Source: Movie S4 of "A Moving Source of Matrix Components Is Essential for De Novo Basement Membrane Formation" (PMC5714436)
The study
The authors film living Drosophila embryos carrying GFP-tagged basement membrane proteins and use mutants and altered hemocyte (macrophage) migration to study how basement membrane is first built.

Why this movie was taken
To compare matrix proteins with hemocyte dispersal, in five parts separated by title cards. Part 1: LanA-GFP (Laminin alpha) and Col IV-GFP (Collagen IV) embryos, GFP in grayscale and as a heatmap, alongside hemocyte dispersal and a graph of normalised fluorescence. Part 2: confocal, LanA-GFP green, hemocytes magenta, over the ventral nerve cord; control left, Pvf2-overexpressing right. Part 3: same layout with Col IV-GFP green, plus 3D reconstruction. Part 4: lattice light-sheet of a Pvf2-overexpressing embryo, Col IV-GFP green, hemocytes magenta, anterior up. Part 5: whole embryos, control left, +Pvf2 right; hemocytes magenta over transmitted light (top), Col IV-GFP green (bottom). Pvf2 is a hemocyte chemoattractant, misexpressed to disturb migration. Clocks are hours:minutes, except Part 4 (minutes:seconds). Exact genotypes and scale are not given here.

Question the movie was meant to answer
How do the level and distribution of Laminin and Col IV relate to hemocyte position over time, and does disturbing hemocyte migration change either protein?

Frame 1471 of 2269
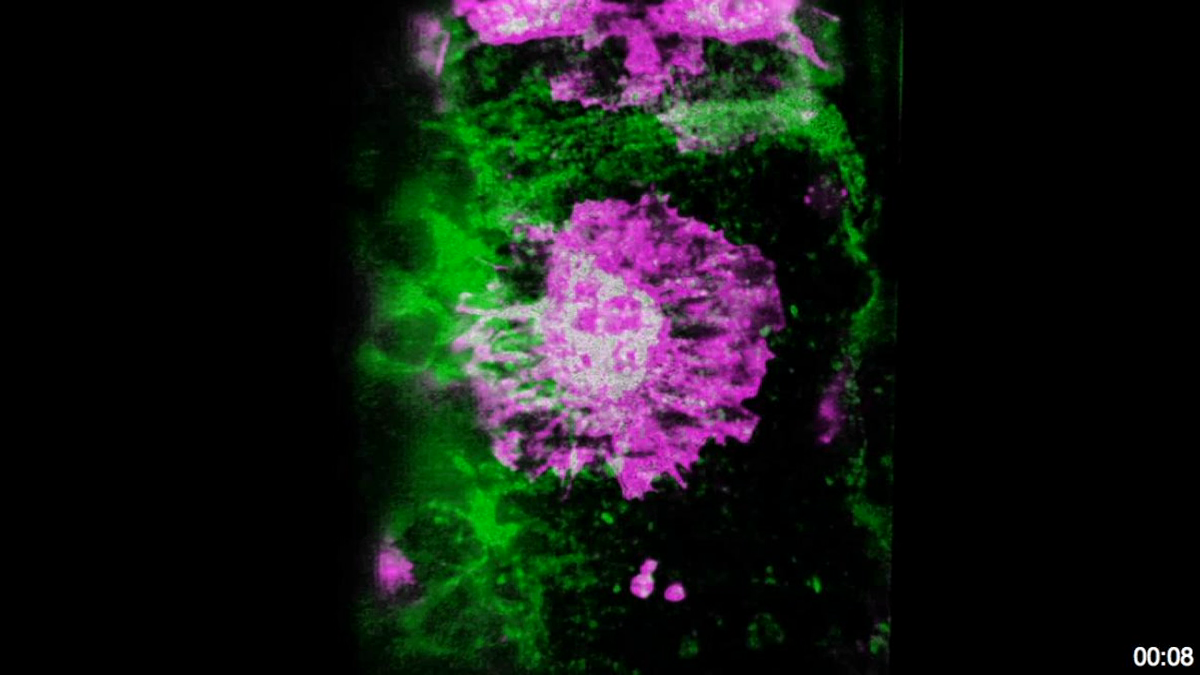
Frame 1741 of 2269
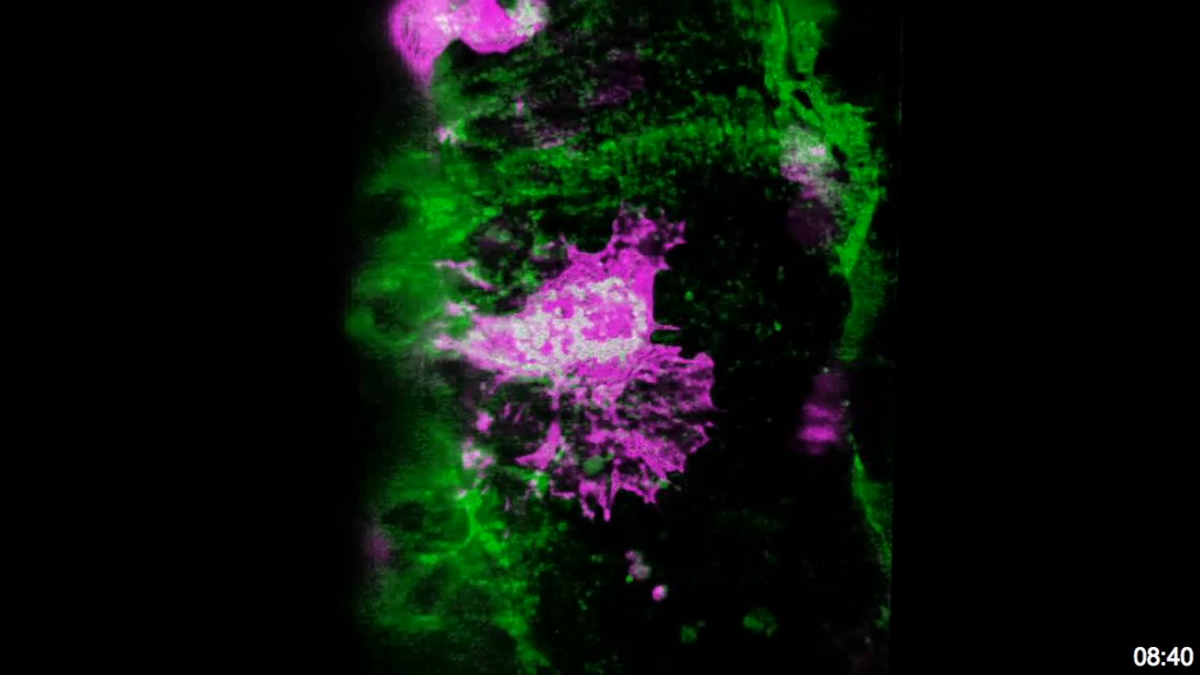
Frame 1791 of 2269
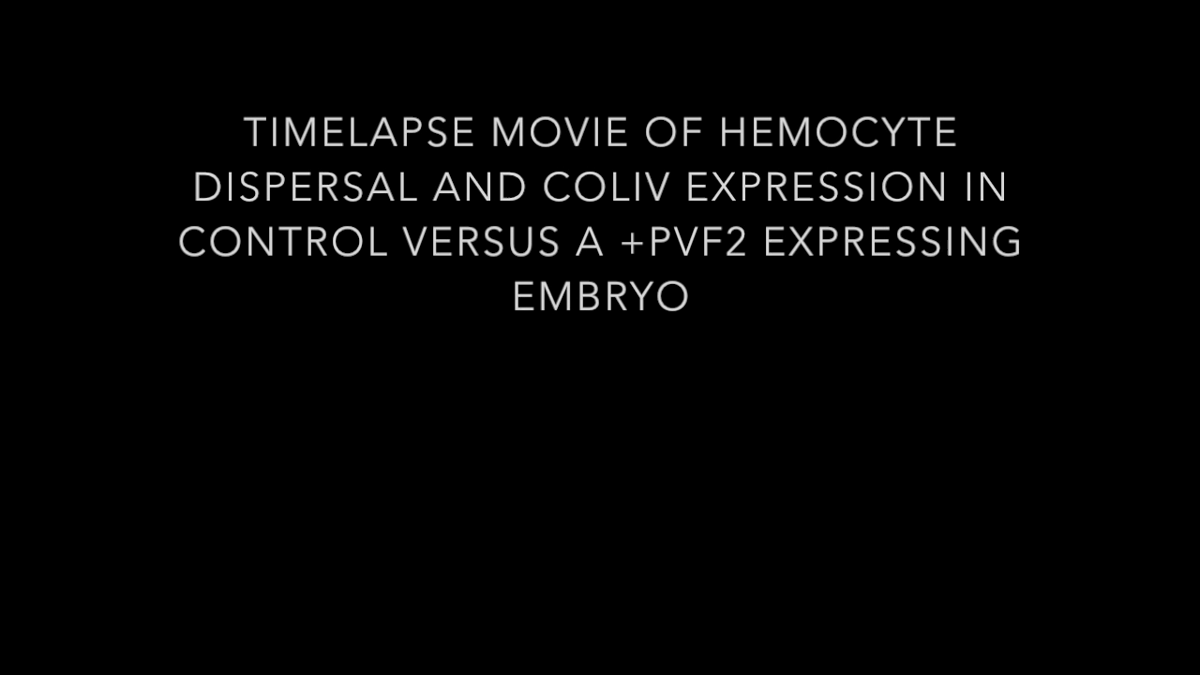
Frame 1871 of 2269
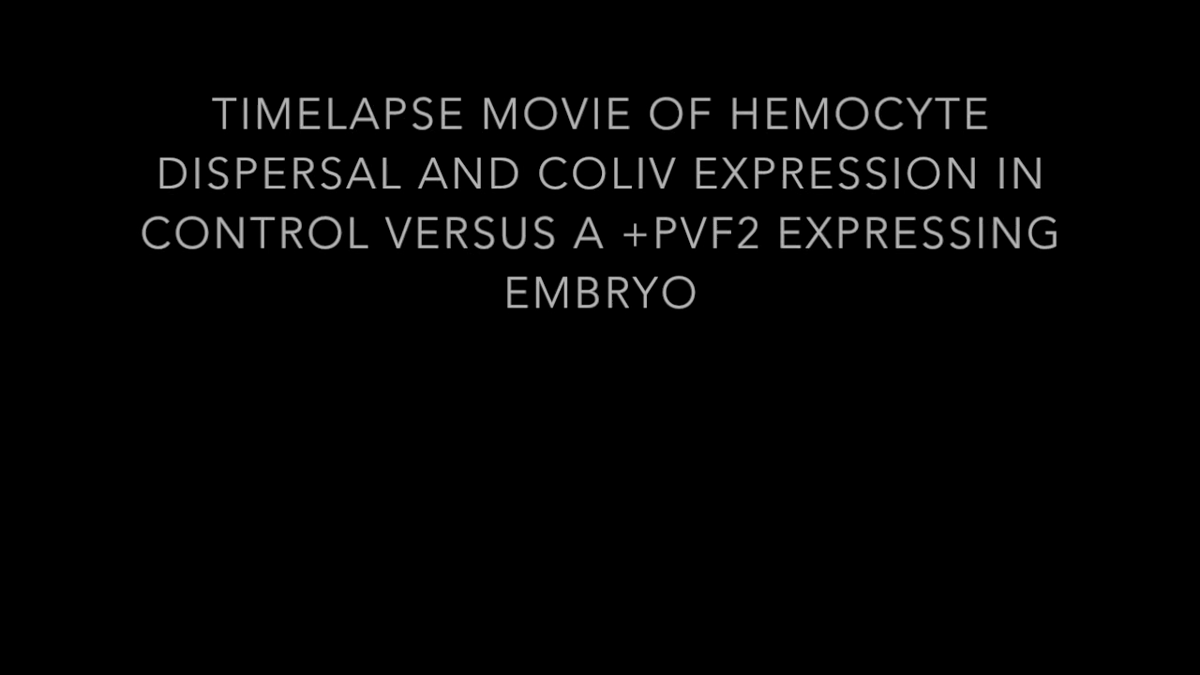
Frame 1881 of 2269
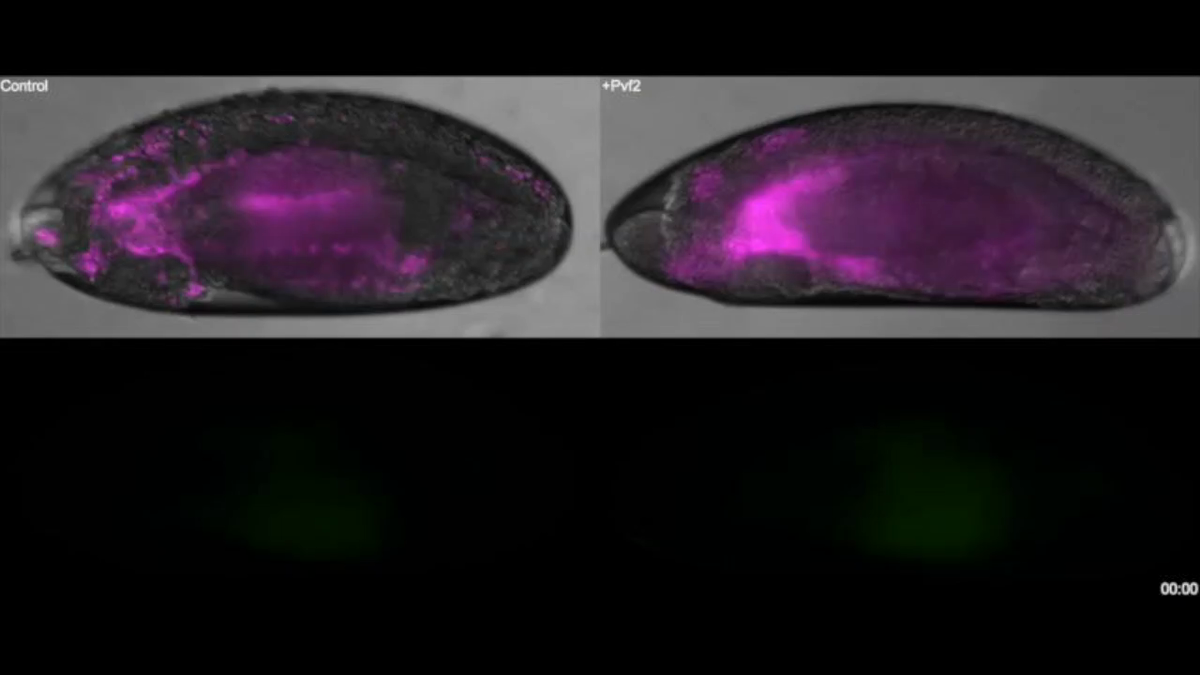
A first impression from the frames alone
The hemocyte keeps its Collagen IV store on the side facing existing matrix. Seen: the granular Col IV-GFP inside the cell becomes lopsided. From about 03:52 the main unlabelled gap, probably the nucleus, lies toward the Collagen IV-poor flank, and by 07:44-08:40 the granules extend toward and into the arm over the Collagen IV-rich sheet, while the lamella on the bare side carries little. Inference: matrix adhesion may orient the secretory apparatus, so old matrix attracts new deposition and patchy matrix reinforces itself. The granules could instead be matrix taken back up at that side, or the cell may simply be thicker there. One cell only.

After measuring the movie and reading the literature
Collagen store shifts sides inside a blood cell
In one filmed fly blood cell the internal collagen first lay toward the bare side and minutes later slightly toward older matrix, mostly following where the nucleus and thick cytoplasm lay, so the clip does not show that old matrix attracts the store.

The tests that would show matrix orienting a secretory apparatus cannot be run here: there is no organelle marker, no adhesion mutant and no pulse label. The replication test that can be run came out against it. In the control lattice light-sheet movie (S3), granules lean toward the brighter matrix in 9 of 28 cell-regions, and in 7 of 13 where the matrix difference is largest.

What is seen is one hemocyte with Collagen IV-rich matrix on its left. A gap free of Col IV-GFP but full of cytoplasmic mCherry, probably the nucleus, lies on the bare side from frame 1529 onward. Late in the clip the soma tapers toward the matrix and granules occupy the broad part of the taper. The first reader's picture is right for those late frames.

The store is not kept there. After removing diffuse haze, its centroid leans toward matrix in 0 of 16 early, 19 of 27 middle and 19 of 20 late frames. So it moved from the bare side to the matrix side, while the matrix stayed put. The late lean is small, 1-3% of soma width, and 8 of 9 filter settings keep its sign. Matrix puncta are three times commoner outside the cell on the left, so some of the lean may be matrix lying over or under the cell. The seemingly empty bare-side lamella is explained by background: after subtraction the two sides match, 23-35 against 28-31.

The most likely account is cell shape with nuclear displacement. Granule cover of the soma outside the nucleus is nearly equal left and right in the later windows, and control cells fill thick extensions in either direction. It is not complete: early on, gap and granules both lay toward the bare side, and the lean does not follow a simple taper index. Contact with the neighbour above, around 1529-1561, is a possible trigger, untested.

One panel of the source paper favours the first reader. In Fig S1H, one of two control hemocytes has its granules at the end touching bright Collagen IV and a spread lamella nearly free of them; the other has granules along its narrow body. The legend does not comment. Both cells are thick where the granules are, so cell volume fits them equally well.

Polarised nuclei and trafficking toward protrusions are known in cultured cells. What is left is a time course in one cell. Directed release, feedback and re-uptake are all untested.

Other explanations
1. Matrix orients the secretory apparatus and reinforces itself (about 8%). For: 19 of 20 late frames; one of two control hemocytes in Fig S1H has granules clustered in the end touching bright Col IV and few in its spread lamella, the other has granules along its narrow body from the matrix end. Against: 0 of 16 early frames with matrix on the same side; 9 of 28 regions in Movie S3; Fig S1H cells are thick at that end and thin elsewhere, so volume explains them as well.
2. Repolarisation after touching the neighbour above (about 12%). For: lamellae meet around 1529-1561 before the shift; contact inhibition is cited by the paper. Against: one event, and the shift is left-right while the neighbour is above.
3. Matrix puncta projected onto the left soma (about 10% as the full account of the late lean). For: threefold more puncta outside on the left. Against: the same bias did not prevent a rightward lean early; it does not explain the gap.
4. Re-uptake of matrix on that side (about 5%). Untested; a single GFP label cannot separate it from synthesis.

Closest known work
PMC5714436 (opened; source): Fig S1H shows a comparable still arrangement; differs by being static, two cells, not discussed.
PMC8963884 (passages opened), nearest for mechanism: RPE1 nucleus-Golgi axis aligns with migration, trafficking follows protrusions after about 20 min, and the axis may follow shape passively. Differs: cultured human cells, organelle markers, no matrix cue.
PMC7463699 (passages opened): nucleus moves rearward in spreading fibroblasts; no collagen cargo.
PMC5695906 (passages opened): hemocytes lay laminin that aids their own migration, with Rab8; no cargo orientation in passages read.
PMC2941037 (passages opened): hemocyte Col IV around renal tubules; no orientation of stores in passages read.
PMC3044864 (abstract only): ER-resident dPlod partly overlaps intracellular Col IV.
Left as new: only a time course, in one cell, of the store shifting from the bare to the matrix side.

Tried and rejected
Largest-gap detection jumped between gaps and was replaced by local tracking from 1529. Raw GFP left-right comparison rejected for matrix haze. Magenta as volume control rejected: display flat near 200. Arm tip rejected: few pixels, mixed matrix. Early report wording that granules simply follow the nucleus was narrowed, because the early window contradicts it. Searches found no report of hemocyte Col IV stores oriented to matrix.

